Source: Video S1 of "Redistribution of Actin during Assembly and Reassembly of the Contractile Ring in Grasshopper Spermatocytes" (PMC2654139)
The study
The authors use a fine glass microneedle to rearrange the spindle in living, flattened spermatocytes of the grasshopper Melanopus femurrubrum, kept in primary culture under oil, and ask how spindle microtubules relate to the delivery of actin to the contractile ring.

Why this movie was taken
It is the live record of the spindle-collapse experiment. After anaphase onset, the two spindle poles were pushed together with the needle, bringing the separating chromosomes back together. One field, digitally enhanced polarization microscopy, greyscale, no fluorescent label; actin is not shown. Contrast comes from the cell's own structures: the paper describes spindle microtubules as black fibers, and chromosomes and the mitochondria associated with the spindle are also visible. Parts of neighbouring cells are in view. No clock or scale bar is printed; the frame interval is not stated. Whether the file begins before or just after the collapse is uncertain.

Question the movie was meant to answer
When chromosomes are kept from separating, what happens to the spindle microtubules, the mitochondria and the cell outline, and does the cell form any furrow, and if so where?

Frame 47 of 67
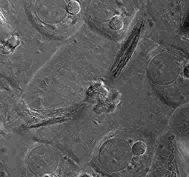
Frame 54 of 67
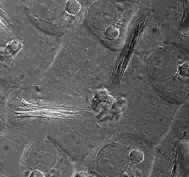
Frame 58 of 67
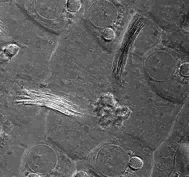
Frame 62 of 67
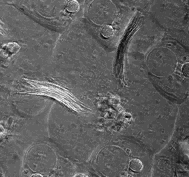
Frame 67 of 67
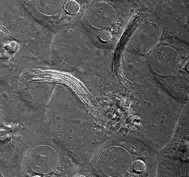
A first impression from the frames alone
One cell appears to form two furrows, each near the middle of a mitochondrial bundle and none at the chromosomes. Seen: borders meet the near bundle around its middle by about frame 58 and the far bundle around its middle from about frame 53. Each outlines a lobe without visible chromosomes. Known: in normal division the furrow forms midway between separated chromosome sets, in the interzone. Inference: each bundle acts like a small midzone, so one collapsed spindle may specify two division planes. The mid-bundle position is unexpected if all microtubules in a bundle point outward from collapsed poles, because their plus ends should then lie toward the outer tip. It hints at antiparallel overlap inside each bundle, or at microtubule plus ends ending partway along the mitochondria. The far furrow is less certain because neighbours touch it.

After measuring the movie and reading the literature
Collapsed spindle makes two off-centre division furrows
When the spindle of a grasshopper sperm-forming cell was squashed so its chromosomes could not separate, the cell pinched around the middle of each of two side bundles of microtubules and mitochondria, away from the chromosomes; the paper that supplied the movie already reports and explains this.

When the two poles of an anaphase spindle are pushed together, the chromosomes stay in one clump and two bundles of microtubules and mitochondria grow out. The first reader saw the cell pinch around the middle of each bundle and not at the chromosomes.

Some tests came out against an easy reading. The border peaks are no taller than those in random strips of the same frames: only 1 of 48 border-frames passes the 95th percentile. The near bundle's upper border could not be tracked. Optical sections and actin, which would exclude neighbouring cells, do not exist for this cell.

What does hold is position. In this one cell, the near lower border lies at 0.47-0.62 of bundle length, measured from the chromosome end, in 12 of 12 late frames. The far right border lies at 0.42-0.55 in 12 of 12, and the far left border is mid-bundle in 11 of 12. Random strips land there about 30% of the time. The frames are not independent, so this is description and not a significance test. By eye the borders are clear, and the authors mark both sites.

The reader found a mid-bundle furrow surprising if plus ends point outward. Movement explains it: the far left border slides from 0.77-0.92 in frames 32-38 to 0.40-0.48 in frames 62-67. A folded spindle in Video S2 does the same, from 0.74-0.80 to 0.51-0.58. The shift is not established for the near bundle.

Two furrows are not universal among the movies opened. In Video S11 a collapsed spindle pushed to the cortex makes a single constriction around both bundles.

The source paper reports the finding as a main result. Fig. 1B is this cell; furrows initiate near the distal end of each lateral spindle and constrict around its midpoint, n = 12. Fixed cells show a tubulin-free midzone with an actin ring on lateral spindles (n = 5 and 5), and in folded cells the distal half grows from 2.3 to 12.1 um (n = 7). The authors conclude that each bundle is a bipolar spindle, with a new outer half of presumed opposite polarity. They credit Ris in 1949 with paired ectopic furrows.

A plus-tip mechanism without overlap is known from monopolar cytokinesis and might act first. Polarity and cause remain untested in the movie. The finding is real, sensibly interpreted, and already the paper's own.

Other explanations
1) Borders belong only to neighbours. For: the far left border is shared with a neighbour, and peak heights do not beat random strips. Against: far right and near lower borders appear late and hold mid-bundle positions in 12 of 12 frames; the authors mark both sites with arrows on both sides in this cell, and fixed cells show actin rings at both sites. About 4%. No optical sections exist to test it. 
2) Plus tips of parallel microtubules ending partway along passive mitochondria, as in monopolar cytokinesis. For: monopolar HeLa cells furrow without a conventional midzone. Against: fixed cells have microtubules on both sides of the ring with a gap between. About 6%; it could describe the first moments. 
3) Mitochondria place the furrow. Against: an equator cleared of mitochondria still cleaves (Fig. 9, n = 5). In the ectopic furrows of Fig. 9, however, mitochondria and microtubules moved together. About 2%.

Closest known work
PMC2654139 (source, opened): same cell, same two furrows, same mid-bundle position, same explanation; nothing in the observation is left as new, and only direct polarity marking is undone. Ris 1949 (not opened; known only through the source): paired ectopic furrows around lateral spindles when chromosomes stick. PMC3672163 (opened, passages): monopolar cytokinesis in HeLa without a midzone; differs in being drug-induced, one furrow. PMC6398982 (opened, passages): plus-tip RhoA activation, discusses monopolar furrowing; differs in organism and geometry. The group's earlier papers cited as 27 and 29 were not found in the open collection.

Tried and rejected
Peak z as evidence: rejected, since random strips give equal or higher values. Automatic tracking of the near upper border: no stable position. Early near-bundle shift from 0.69-0.80 (frames 53-55, z 2.1-3.5): too weak to claim. Automatic far-bundle length varied 47-73 px. Video S11 as a repeat of two furrows: rejected, it shows one constriction. Not possible here: optical sections, actin or myosin at these furrows, polarity, and completion of abscission.

